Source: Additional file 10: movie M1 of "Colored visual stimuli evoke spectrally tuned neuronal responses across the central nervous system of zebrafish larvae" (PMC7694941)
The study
The authors use two-photon calcium imaging in 3- and 5-day-old zebrafish larvae to map which neurons in the brain and spinal cord respond to light flashes matched to the four cone types.

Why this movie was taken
It is an example of the raw recording. A 5-day-old Tg(elavl3:H2B-GCaMP6s) albino larva, paralysed and held in agarose, is viewed from the dorsal side. Nearly all neurons carry the calcium sensor GCaMP6s in their nuclei (brighter when calcium rises). Six panels show planes at 50, 75, 100, 125, 150 and 175 µm depth (presumably in reading order; not labelled). Each plane was recorded in its own 176 s run, one scan per 420 ms; playback is 8.4x. After about 20 s of rest, 100 ms LED flashes come every 12.5 s: UV, violet, blue, red, repeated three times. Coloured spots mark the flashes (in the paper's figures: magenta, green, blue, red). Some LED light can leak into the detector during a flash. No scale bar.

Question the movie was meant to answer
Does neuronal calcium signal change around the flashes, in which planes and places, and does it differ between colours?

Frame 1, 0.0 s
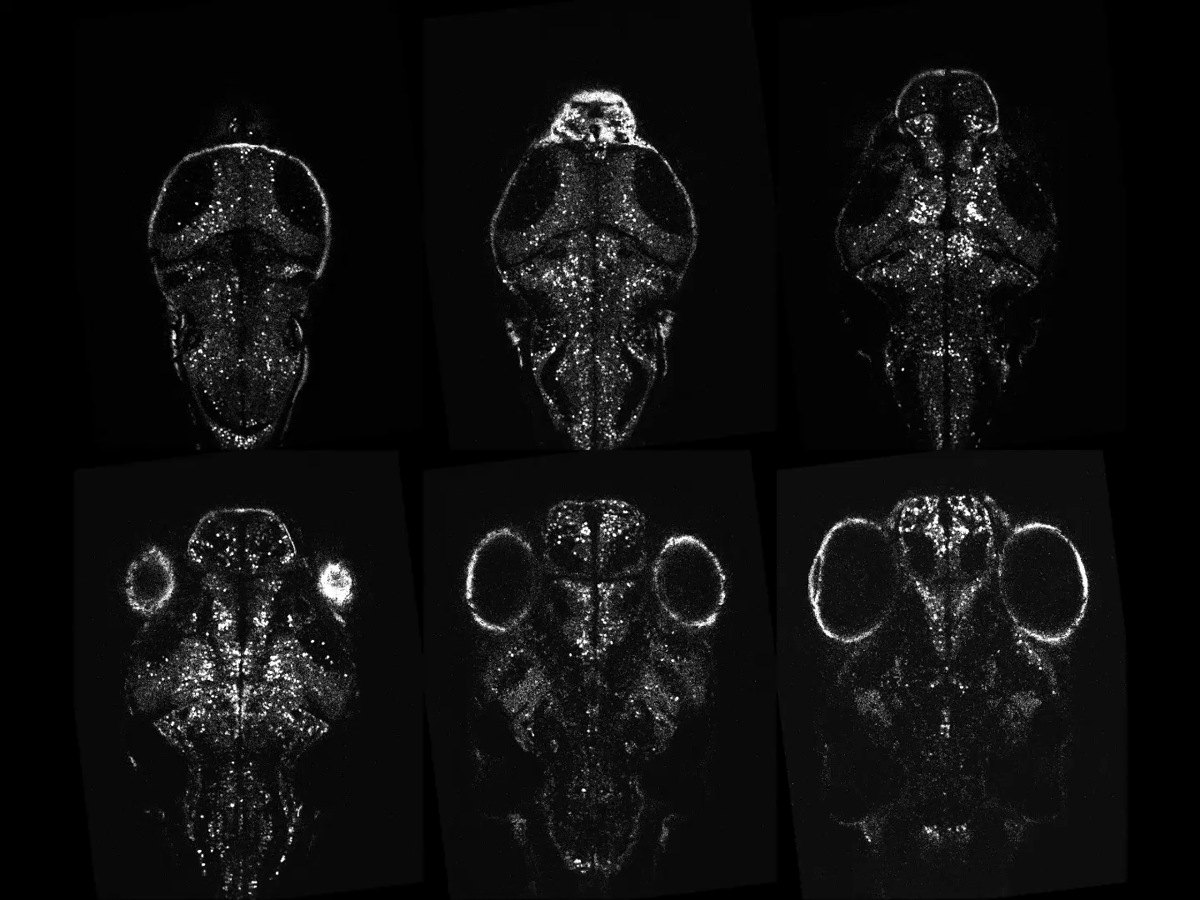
The larval visual system is at rest before any flash, and its brain is already unevenly bright. Normally, UV, blue, green and red cones pass signals through bipolar and amacrine cells to retinal ganglion cells, whose axons cross to the opposite tectum, pretectum and thalamus. From there, activity can reach the hindbrain and spinal motor circuits. The flashes will probe how far each cone's signal travels and whether colours stay distinct; paralysis removes movement but leaves motor commands possible.

GCaMP6s sits in nuclei, so cell bodies appear as dots while the tectal neuropil, packed with axons and dendrites, stays dark beside the periventricular cells. Shallow planes cut tectum, cerebellum and hindbrain; deeper ones add forebrain, ventral midbrain and eyes. The albino eye lacks screening pigment; its bright rim may be partly non-neuronal signal.

No flash spot is present. Bright nuclei cluster near the midline in the midbrain, and the third plane has a denser group on one side of the anterior hindbrain, perhaps spontaneous activity. A single frame cannot separate high calcium from strong sensor expression, so this is the baseline. Because planes were recorded in separate runs, coincidences between panels do not show simultaneous activity.

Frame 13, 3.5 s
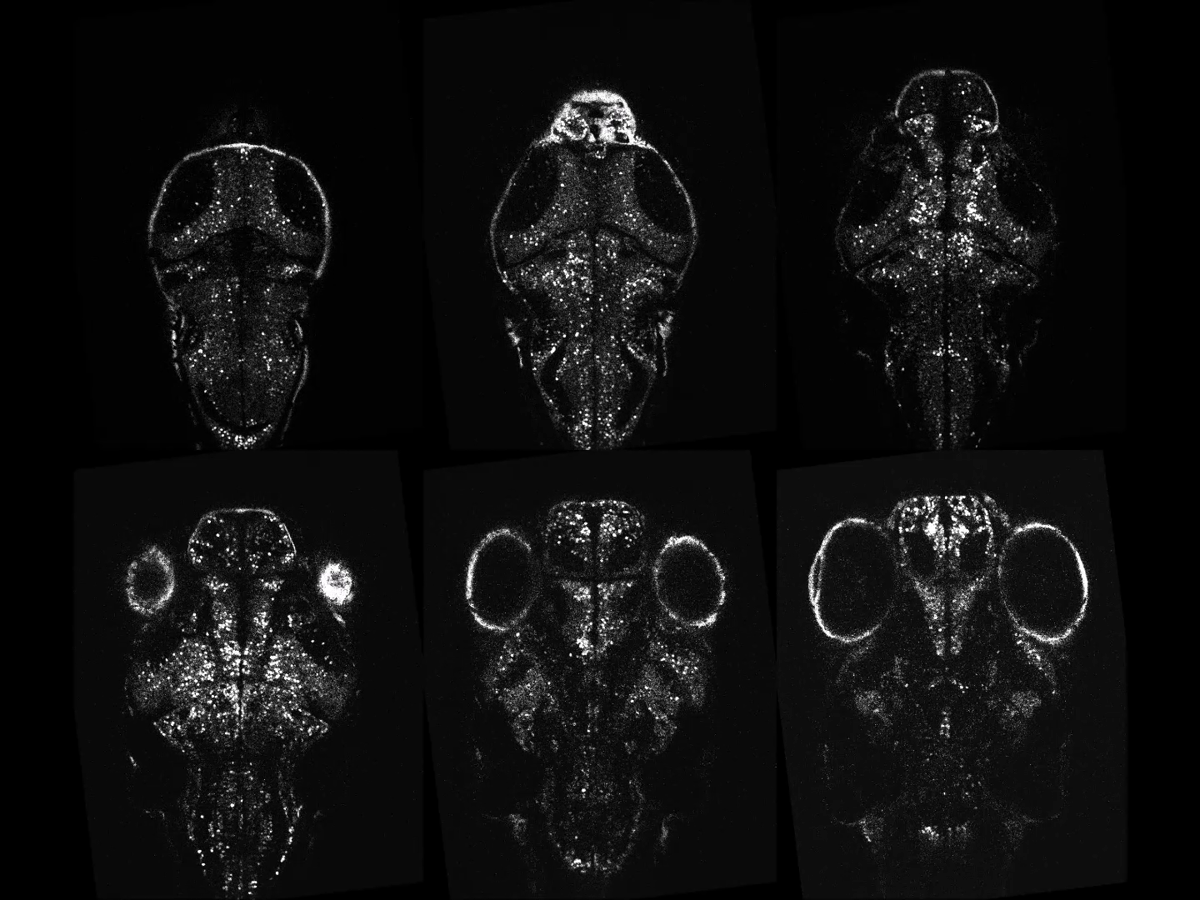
The larva's visual areas become slightly more active in the first seconds of scanning, while much of its hindbrain starts to quiet. Lateral tectal nuclei gain GCaMP6s signal at 100 µm (about 10%) and less at 125 µm, and the thalamic and pretectal region at 100 µm brightens a little. Meanwhile the dense one-sided anterior hindbrain group at 100 µm loses about a tenth of its signal, and the bright hindbrain rows at 75 µm dim as well. That dimming supports the earlier guess of raised calcium rather than strong expression alone.

The labels run to 176 s, the length of one run, so they are recording seconds and the first flash is still about 18 s away. No LED can therefore explain the tectal rise. The scanning laser has just switched on, and some of its light or the fluorescence it excites may act as a visual stimulus; this would suit a shared rise in tectal and pretectal cells across separate runs. Spontaneous activity is the alternative. The eye rims show no clear change.

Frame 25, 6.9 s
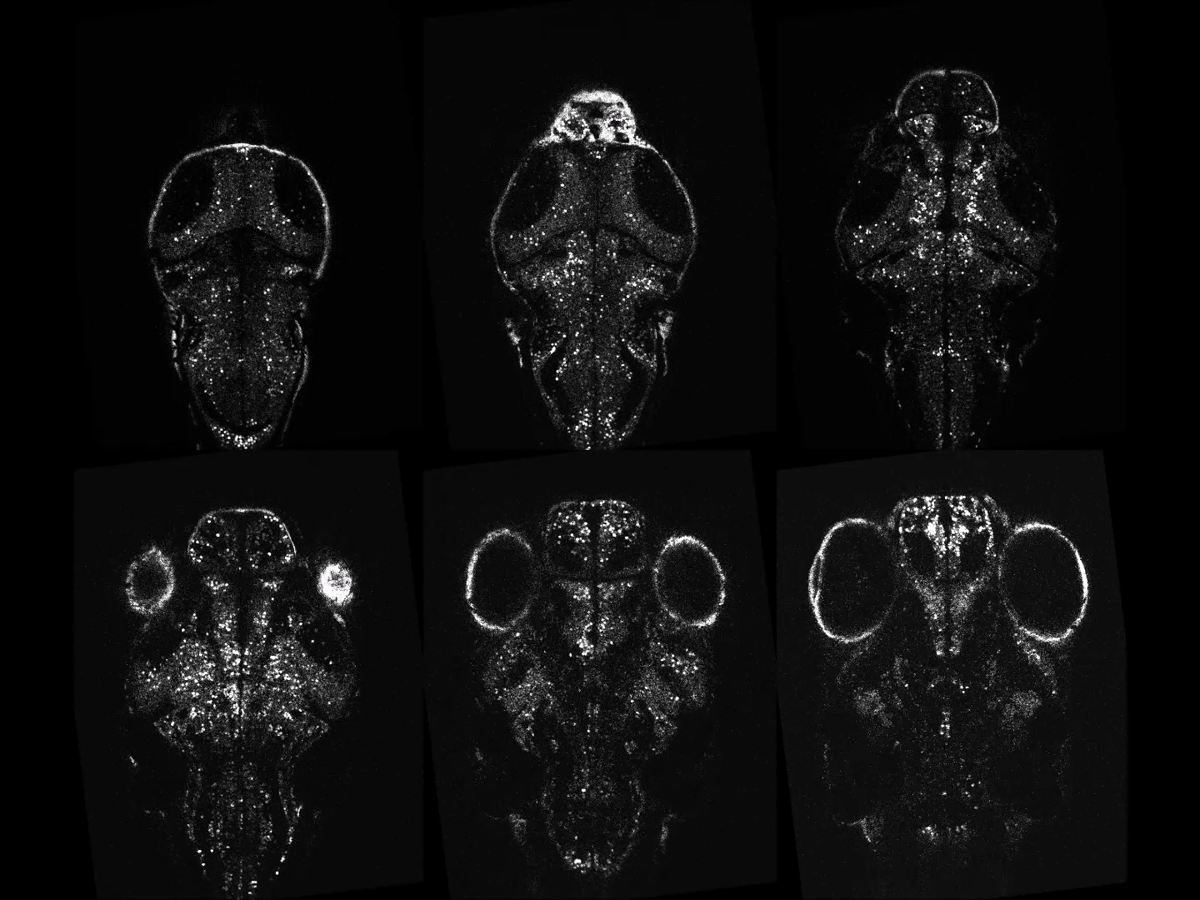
Activity falls across the midbrain and hindbrain, as if a shared drive at the start of the recording were wearing off. Within about 3 s the paired pretectal nuclei at 125 µm lose roughly a sixth of their GCaMP6s signal, and tectal nuclei at 50 and 75 µm dim too. The one-sided anterior hindbrain group at 100 µm and the bright hindbrain rows at 75 µm fall by about a fifth. Forebrain nuclei in the deeper planes and the eye rims keep their brightness, which argues against uniform bleaching.

A fall over a few seconds is what nuclear GCaMP6s would show as calcium clears after firing drops. Because retinorecipient areas dim in several separately recorded planes at the same time after scan onset, adaptation to the laser's own light is a reasonable guess. The hindbrain group could instead be ending a spontaneous bout that had begun before recording. No flash has been given yet, so colours are not involved.

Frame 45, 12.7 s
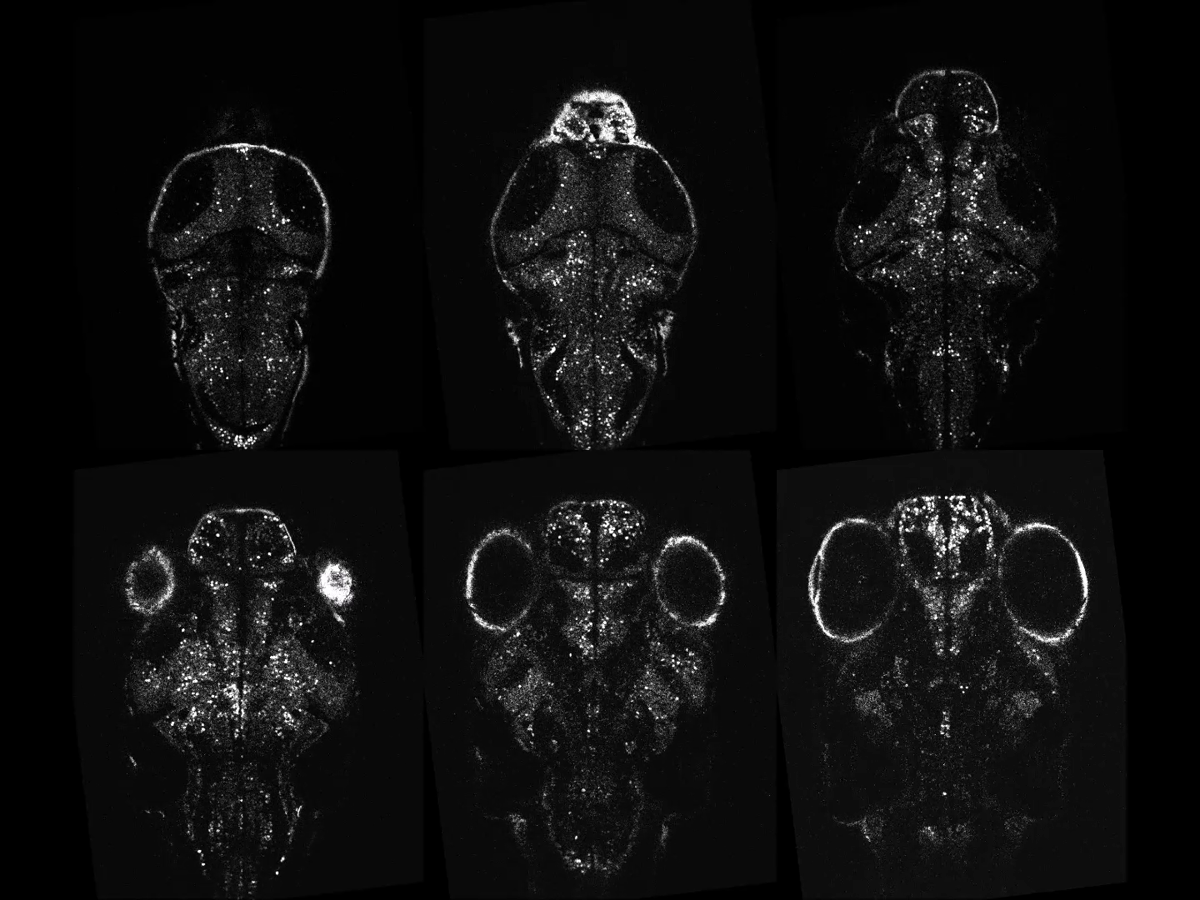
The larva's midbrain keeps quieting toward a resting level, while hindbrain activity begins to change sides. At 125 µm, medial midbrain, pretectal and anterior hindbrain nuclei lose more GCaMP6s signal, and the one-sided anterior hindbrain group at 100 µm has lost most of its excess brightness. At 75 µm the hindbrain rows that were brightest at the start dim, but rows across the midline and caudal hindbrain nuclei brighten near 12 s. Forebrain nuclei and the eye rims change little.

The regional loss fits less firing rather than bleaching. Tectum and pretectum have now declined in every plane that contains them, which continues to suit adaptation after the scanning laser switched on. The new rise at 75 µm needs another cause: no flash has occurred, so hindbrain circuits generate it themselves, perhaps as part of a fictive motor command. This rest period sets the baseline against which flashes must be judged.

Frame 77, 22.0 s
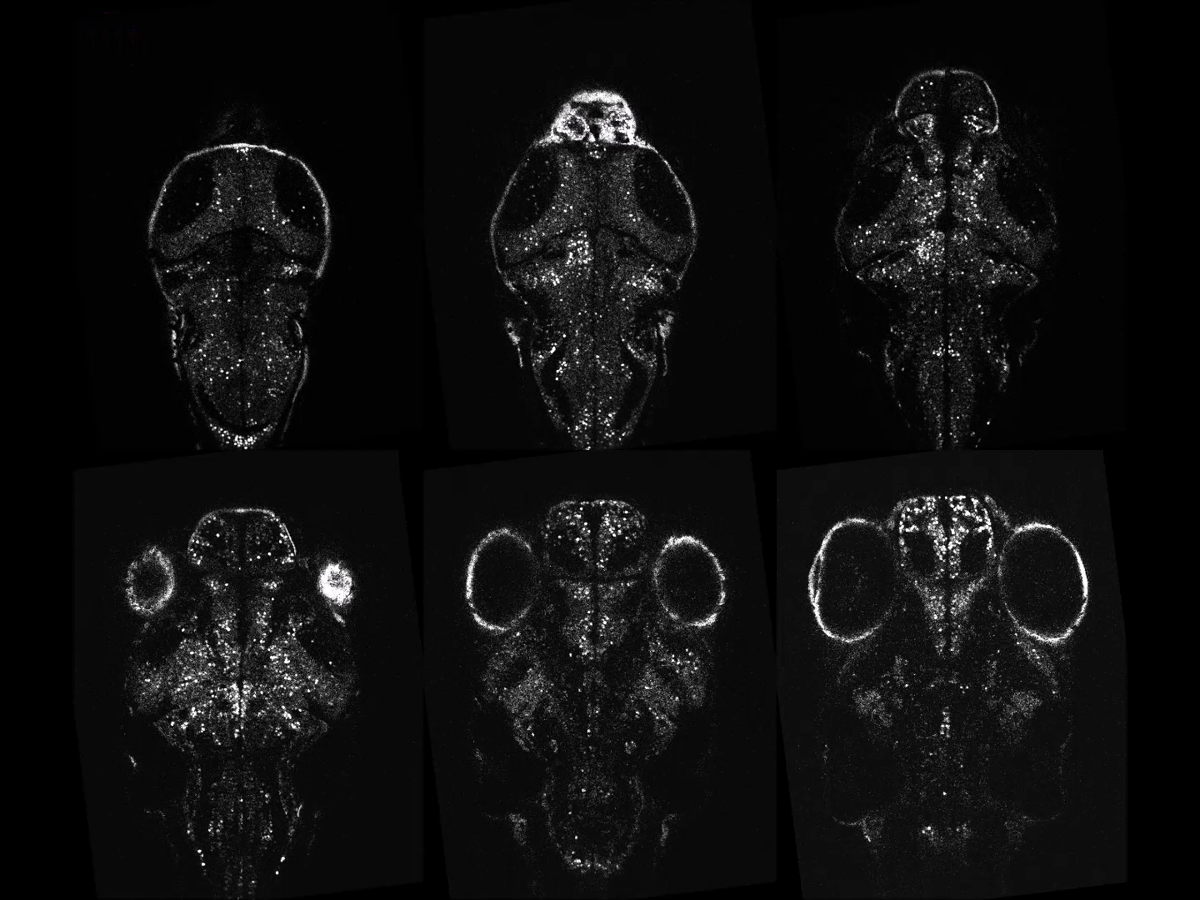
The anterior hindbrain hands its activity from one side to the other before any flash. At 75 µm the column just behind the tectum on one side (the left, if this dorsal view is not mirrored) gains GCaMP6s signal from about 12–15 s to nearly twice baseline by 21 s, while the right column fades. At 100 µm the left group brightens from about 18 s, across the midline from the right-hand group that was bright at 0 s. Lateral cerebellar nuclei at 75 µm also brighten, most clearly on the right, opposite the active column.

The first UV flash falls at 21.4 s, too late to start either rise. In other larvae the anterior rhombencephalic turning region (ARTR) switches sides in this place and biases turning, and cerebellar signals show the opposite laterality [PMC4841782]; this population is probably that circuit. Both runs switch the same way at similar times, which could be chance or a common reset at scan onset. Renewed activity rules out simple settling for this region. Forebrain and eye-rim signals change little.

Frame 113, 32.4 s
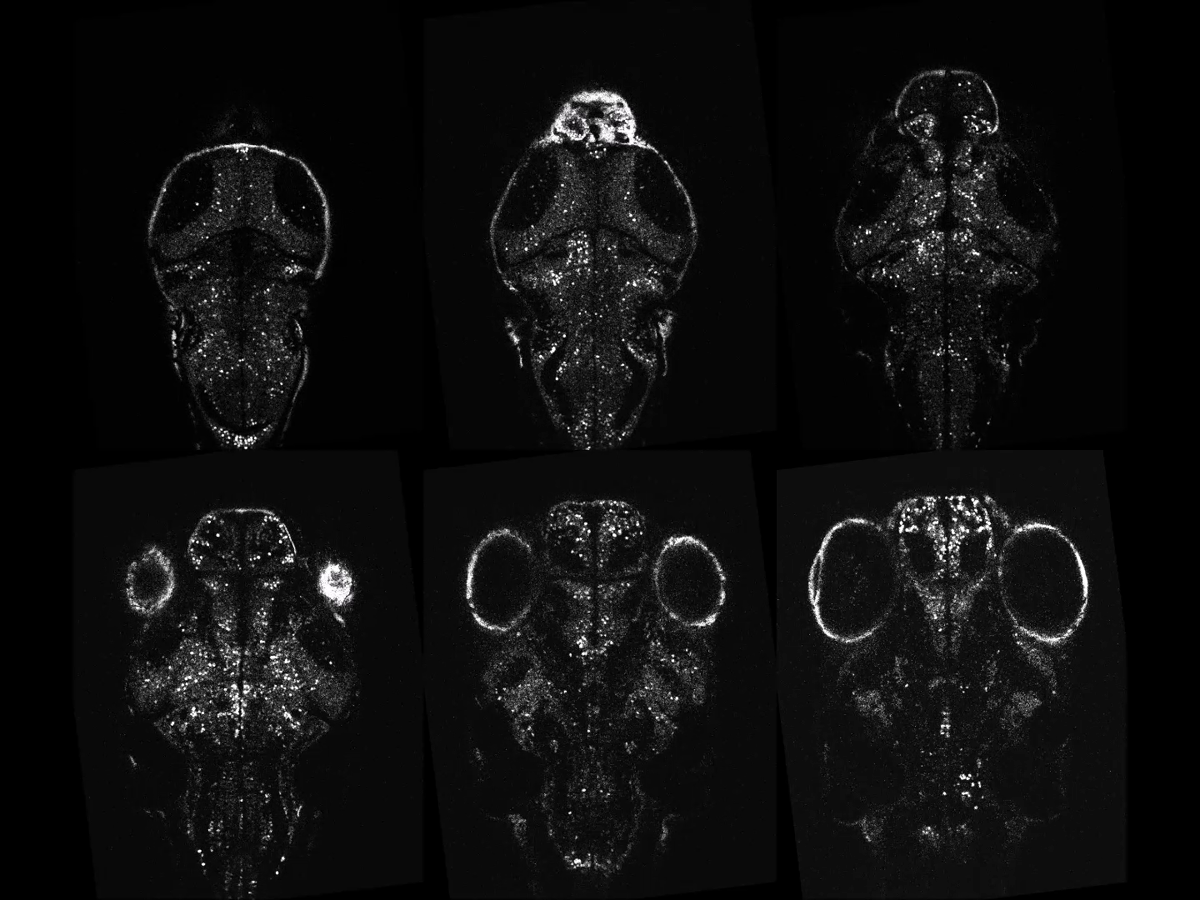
The visual system answers the first UV flash of 21.4 s with a synchronous rise in retinorecipient areas. GCaMP6s signal climbs about 10% in the tectum at 75 and 100 µm, 11–15% in thalamic and pretectal nuclei at 100 µm and 16% in the paired pretectal clusters at 125 µm; it peaks near 23–25 s and then decays. One habenula at 75 µm, on the left side, rises about 10% while the other does not, as known for the light-responsive left dorsal habenula [PMC3969106]. The rise follows the flash in separate runs, spares the background and outlasts the flash, so it is neural rather than LED leak.

The left anterior hindbrain group at 100 µm peaks near 26 s and then fades. At 175 µm, about eleven ventral hindbrain nuclei on one side, beside the midline, start rising near 24–26 s, are far above baseline by 29 s and reach about 3.5 times baseline near 32 s, while the mirror region stays dark. Such local synchrony suggests shared input; abducens, inferior olive or premotor cells are possible. The event follows the flash by 3–5 s, so a delayed UV effect and a spontaneous bout both remain open.

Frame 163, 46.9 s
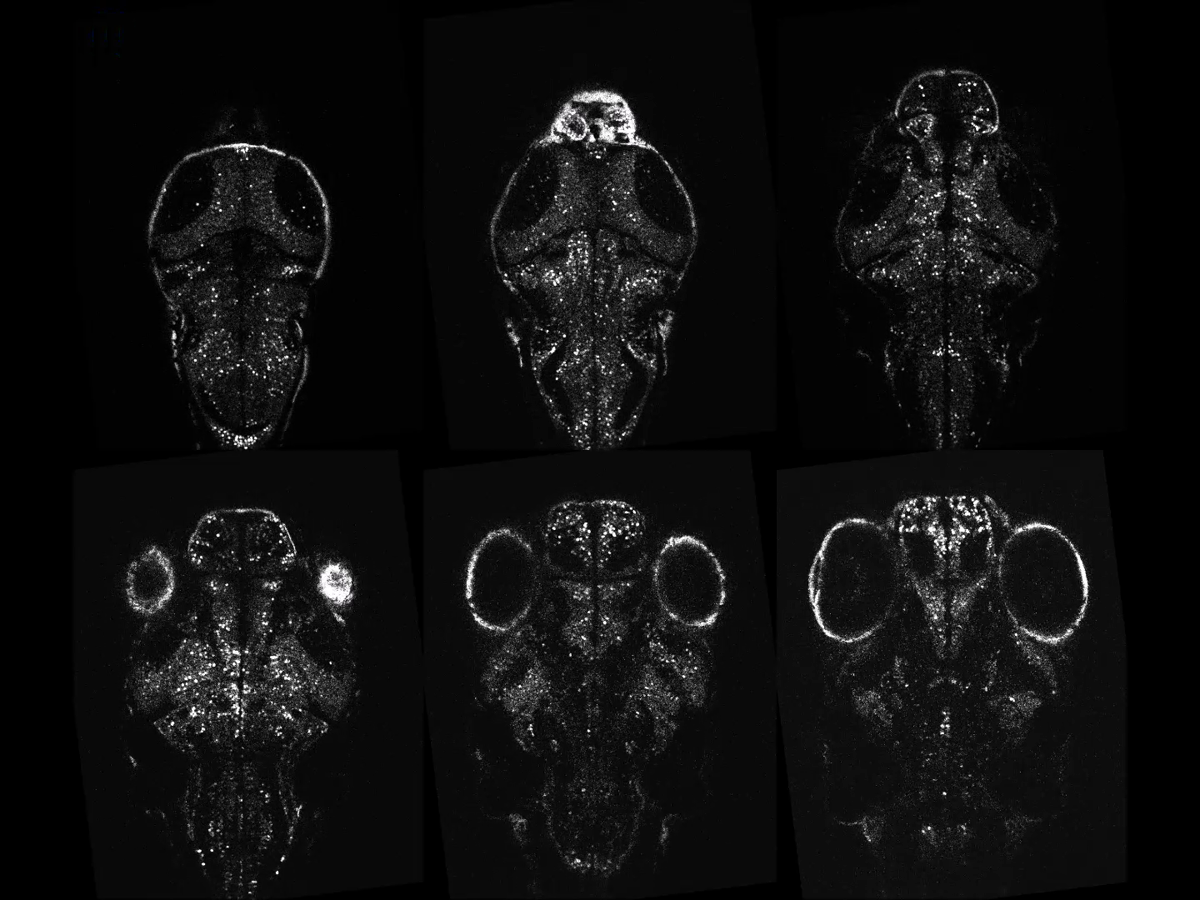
The larva's visual areas respond weakly to violet, its dorsal hindbrain fires a burst, and a blue flash then starts a second burst at another depth. After the violet flash at 34.1 s, pretectal and left thalamic nuclei rise 8–9%, but the tectum rises only 1–2%. At 50 µm, caudal hindbrain nuclei flanking the midline brighten strongly on both sides, peak near 38–39 s and fade by 45 s. At 75 µm this burst is absent; since planes come from separate runs, the larva may simply have responded on one trial and not the other, perhaps with a fictive motor command.

The one-sided ventral group at 175 µm declines from its peak as violet arrives and nears baseline by about 45 s. The left anterior hindbrain column at 75 µm stays active throughout. The blue flash falls at 46.6 s, and by 46.9 s hindbrain columns on both sides of the midline at 75 µm have jumped by 10–15% and the tectum has begun to rise. Such a short delay suits a light-triggered burst, but one trial cannot establish colour preference.

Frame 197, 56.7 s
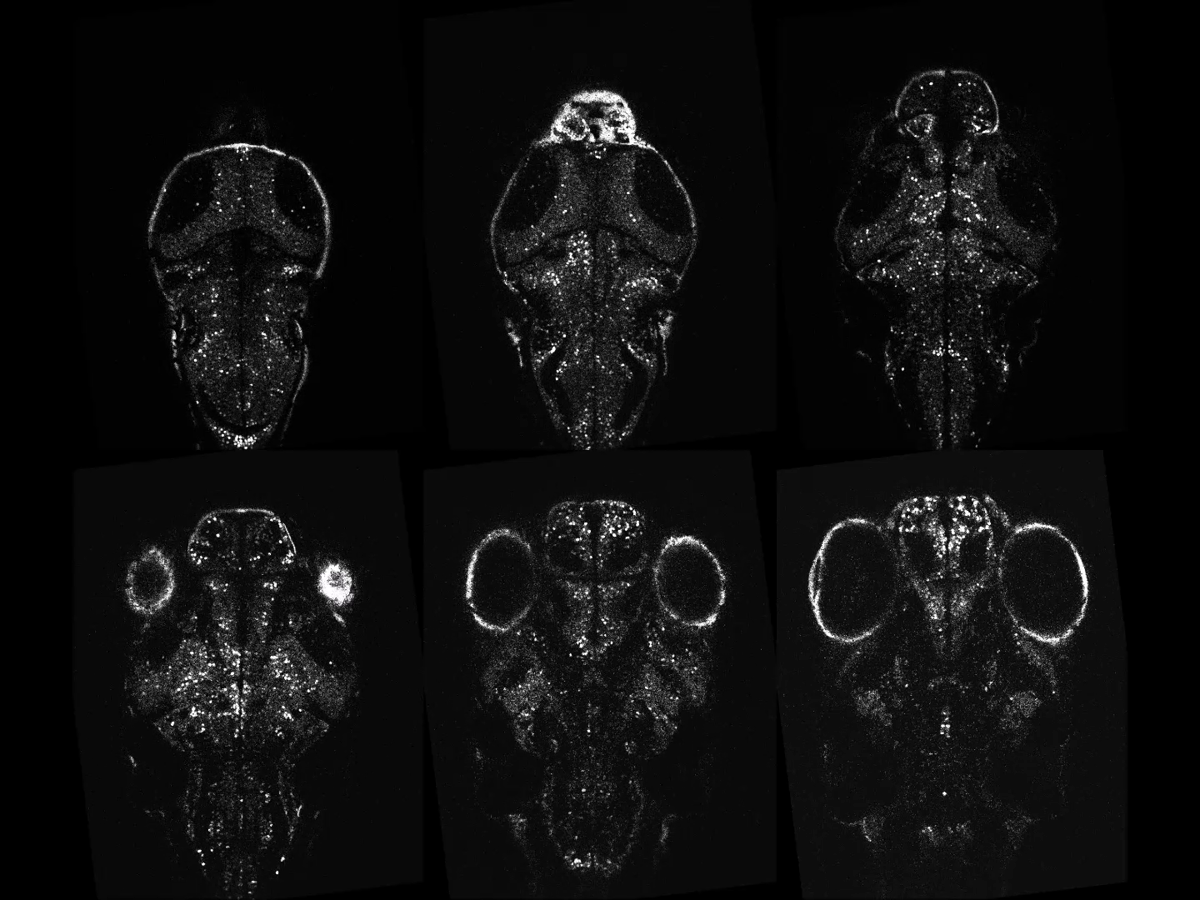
The blue flash drives both the visual areas and, in one run, the hindbrain, and then both relax. Tectal nuclei at 75 and 100 µm rise 6–8% with the left habenula and thalamic nuclei, peak near 48–49 s and return by about 55 s, the course expected of nuclear GCaMP6s after a brief input. At 75 µm the two-sided hindbrain burst peaks near 48.6 s, and its caudal part is back at baseline by 56.7 s. At 150 µm, an arc of lateral midbrain nuclei on both sides peaks near 49 s.

The left anterior hindbrain column at 75 µm is boosted to nearly twice baseline at about 51 s and stays high. In other larvae a flash selectively reinforces the side already active or about to become so [PMC5608914], which fits this change. Lateral cerebellar nuclei opposite the column brighten modestly. At 50 µm, caudal hindbrain nuclei beside the midline brighten from about 50 s and stay bright to 56.7 s, although no new flash has come, so these cells also fire on their own. Forebrain nuclei change little overall.

